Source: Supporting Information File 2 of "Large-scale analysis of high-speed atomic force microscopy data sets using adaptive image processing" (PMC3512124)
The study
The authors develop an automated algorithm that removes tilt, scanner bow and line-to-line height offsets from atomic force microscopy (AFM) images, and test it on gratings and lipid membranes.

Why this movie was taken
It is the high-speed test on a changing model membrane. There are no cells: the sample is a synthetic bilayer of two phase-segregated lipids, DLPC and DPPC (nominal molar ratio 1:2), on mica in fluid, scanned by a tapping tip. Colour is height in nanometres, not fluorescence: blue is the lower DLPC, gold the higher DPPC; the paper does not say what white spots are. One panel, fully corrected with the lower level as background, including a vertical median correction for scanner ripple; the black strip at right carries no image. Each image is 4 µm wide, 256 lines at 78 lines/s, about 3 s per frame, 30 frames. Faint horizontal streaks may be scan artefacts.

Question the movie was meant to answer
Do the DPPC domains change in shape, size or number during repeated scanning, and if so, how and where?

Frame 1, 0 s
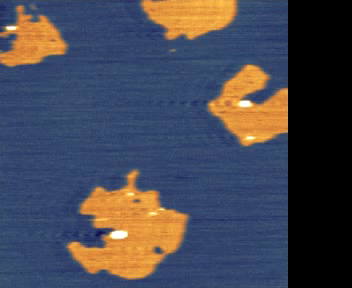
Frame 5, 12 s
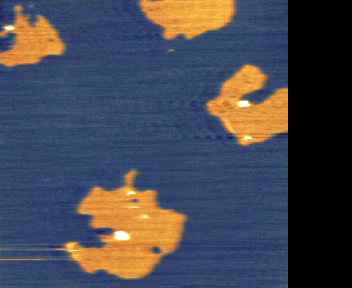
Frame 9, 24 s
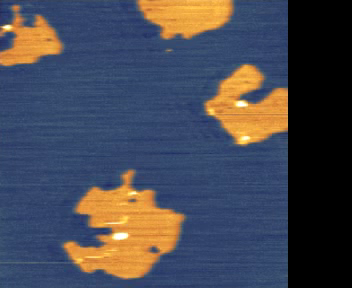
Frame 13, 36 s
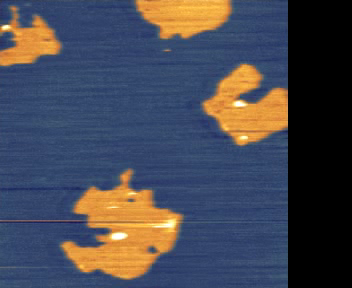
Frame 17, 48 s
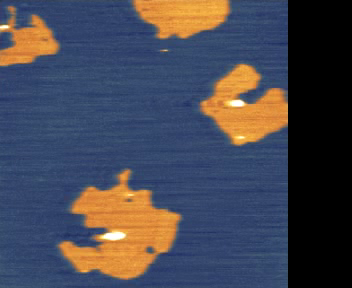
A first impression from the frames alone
Apparent gel height tracks the erosion rate through the whole movie. Seen: corner trimming slows around 42 to 48 s as the gel step dips, rapid loss in all domains begins with the much taller step at 54 s, and loss slows as the step falls at 84 to 87 s. Inference: the step may report tip force through unequal compression of DLPC and DPPC, so one record could give both dose and damage. A threshold or a strongly nonlinear wear law is possible. Because step and tracking can change together, the link is not proof of force.

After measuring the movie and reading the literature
Lipid domains look taller as fast wear begins
In one atomic force microscopy movie, all four solid lipid patches suddenly looked about 0.75 nm taller and began wearing away at their edges in the same 3-second interval, which could mean a harder-pressing tip, but force was not recorded and a continuous link between height and wear is not shown.

Patches of solid DPPC lie in fluid DLPC and are scanned by a tapping tip every 3 s. The first reader proposed that the patches' apparent height tracks their wear and may report tip force. Force itself cannot be tested: the paper gives no setpoint, amplitude, force or temperature for this run, and there is no second movie.

What is seen is a coincidence, in one movie, in 4 of 4 domains. Between 51 and 54 s the apparent step rises by 0.71-0.79 nm in every domain, and the edges retreat by 2.2-3.3 px; afterwards they retreat 0.8-1.4 px (about 12-19 nm) per frame, against averages of 0.00-0.07 px before. All four share one tip, so this is one event, not four.

Continuous tracking is not shown. Height and retreat correlate over the whole movie (rho 0.68), but through two states. Within the quiet state 0 of 4 domains correlate significantly; within the fast state 0 of 4 are positive, and the right domain is negative (-0.80, p=0.01). These tests are weak: the slopes are too uncertain to exclude the slope that joins the two states. Neither a threshold nor a linear law is established.

The finer coincidences are mixed. Progressive early trimming is clear in 1 of 4 domains. Its pause at 42-48 s vanishes after calibrating the threshold on stable domains, though the evidence for lateral broadening in that frame is itself mixed, since the right edge is narrower. In the first reader's favour, the small rise in step at 51 s comes with positive retreat in 4 of 4 domains. At the end, the three surviving domains still lose area at full rate into 84 s; loss stops only in the last interval, in a shifted and blurred frame.

Inference: a harder tip would squeeze the fluid more than the gel, raising the step, and wear the gel edges. The height effect is known under measured force in another bilayer (PMC5266263), and the later fall in step argues against lasting gel thickening. I give this about 60%. A tip change or feedback change remains open, and edge shadows appear at the same moment.

The authors already report rapid degradation, blaming tip heating; Figures 7 and S1 show the colour change, without analysis in the passages read. What remains new is small: the timing of the height jump against the onset of wear. Logged force steps up and down, at constant tracking quality, would decide.

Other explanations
1. Feedback, drive or tracking change without a defined rise in force (about 18%). FOR: dark edge shadows appear at frame 19, edge troughs in row profiles change, frame 30 is blurred and shifted. AGAINST: edge widths in frames 19-28 resemble the quiet state; domains are lost for good.
2. Tip change (pick-up or loss of material) altering contact or apparent height (about 12%). FOR: small bright features vanish near frame 18 and a large bright bar at frame 21 precedes loss of the bright particle. AGAINST: no lasting double-tip shape seen. It cannot be excluded and could itself raise contact pressure.
3. Tip heating and melting or dissolution, as the authors say (about 8% as sole cause). FOR: their text; the step drifts down by 0.011 nm/frame during frames 19-28 (p=0.02), a small thinning that could also be edge bias in shrinking domains. AGAINST: no temperature data; the rise in step is not explained.
4. Processing or display artefact (about 2%). The change is visible in all three processings of Figure 7; background stays near -1.19 nm, except -1.25 and -1.24 nm in frames 27 and 30.

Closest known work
PMC5266263 (opened, passages), the nearest: domain step heights rise with force, by unequal compression. Same: the proposed meaning of the step. Different: other lipids, peak-force tapping with known force, no erosion rate in the passages read. Left as new: only that a step jump and onset of edge wear coincide in this movie.
PMC3512124 (source, opened): tip-caused degradation of this sample, attributed to heating; no step analysis.
PMC7496922 (opened, passages): high-speed AFM dissociates streptavidin-biotin; depends on line rate, weakly or inconsistently on setpoint ratio. Different: no bilayer.
PMC8467407 (opened, passages): review noting contact-mode damage. General.
Ten searches, limited to openly licensed papers, showed no paper plotting apparent step against domain erosion.

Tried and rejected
Two colour-to-height maps. Raw left-domain area, rejected because drift moves it out of view; replaced by drift-matched windows. The 42-48 s pause, rejected as unproven after threshold calibration. Correlation with step before, after or mid-interval: same picture. A first automatic drift call failed, replaced by mask overlap. Alternating 1 px scan wobble handled with two-frame differences. Frame 27 scan artefact masked in area measurements. My earlier reading that within-state nulls argue against tracking was withdrawn: slopes are too uncertain. My earlier statement that the gel interior does not thin in the fast state was corrected.

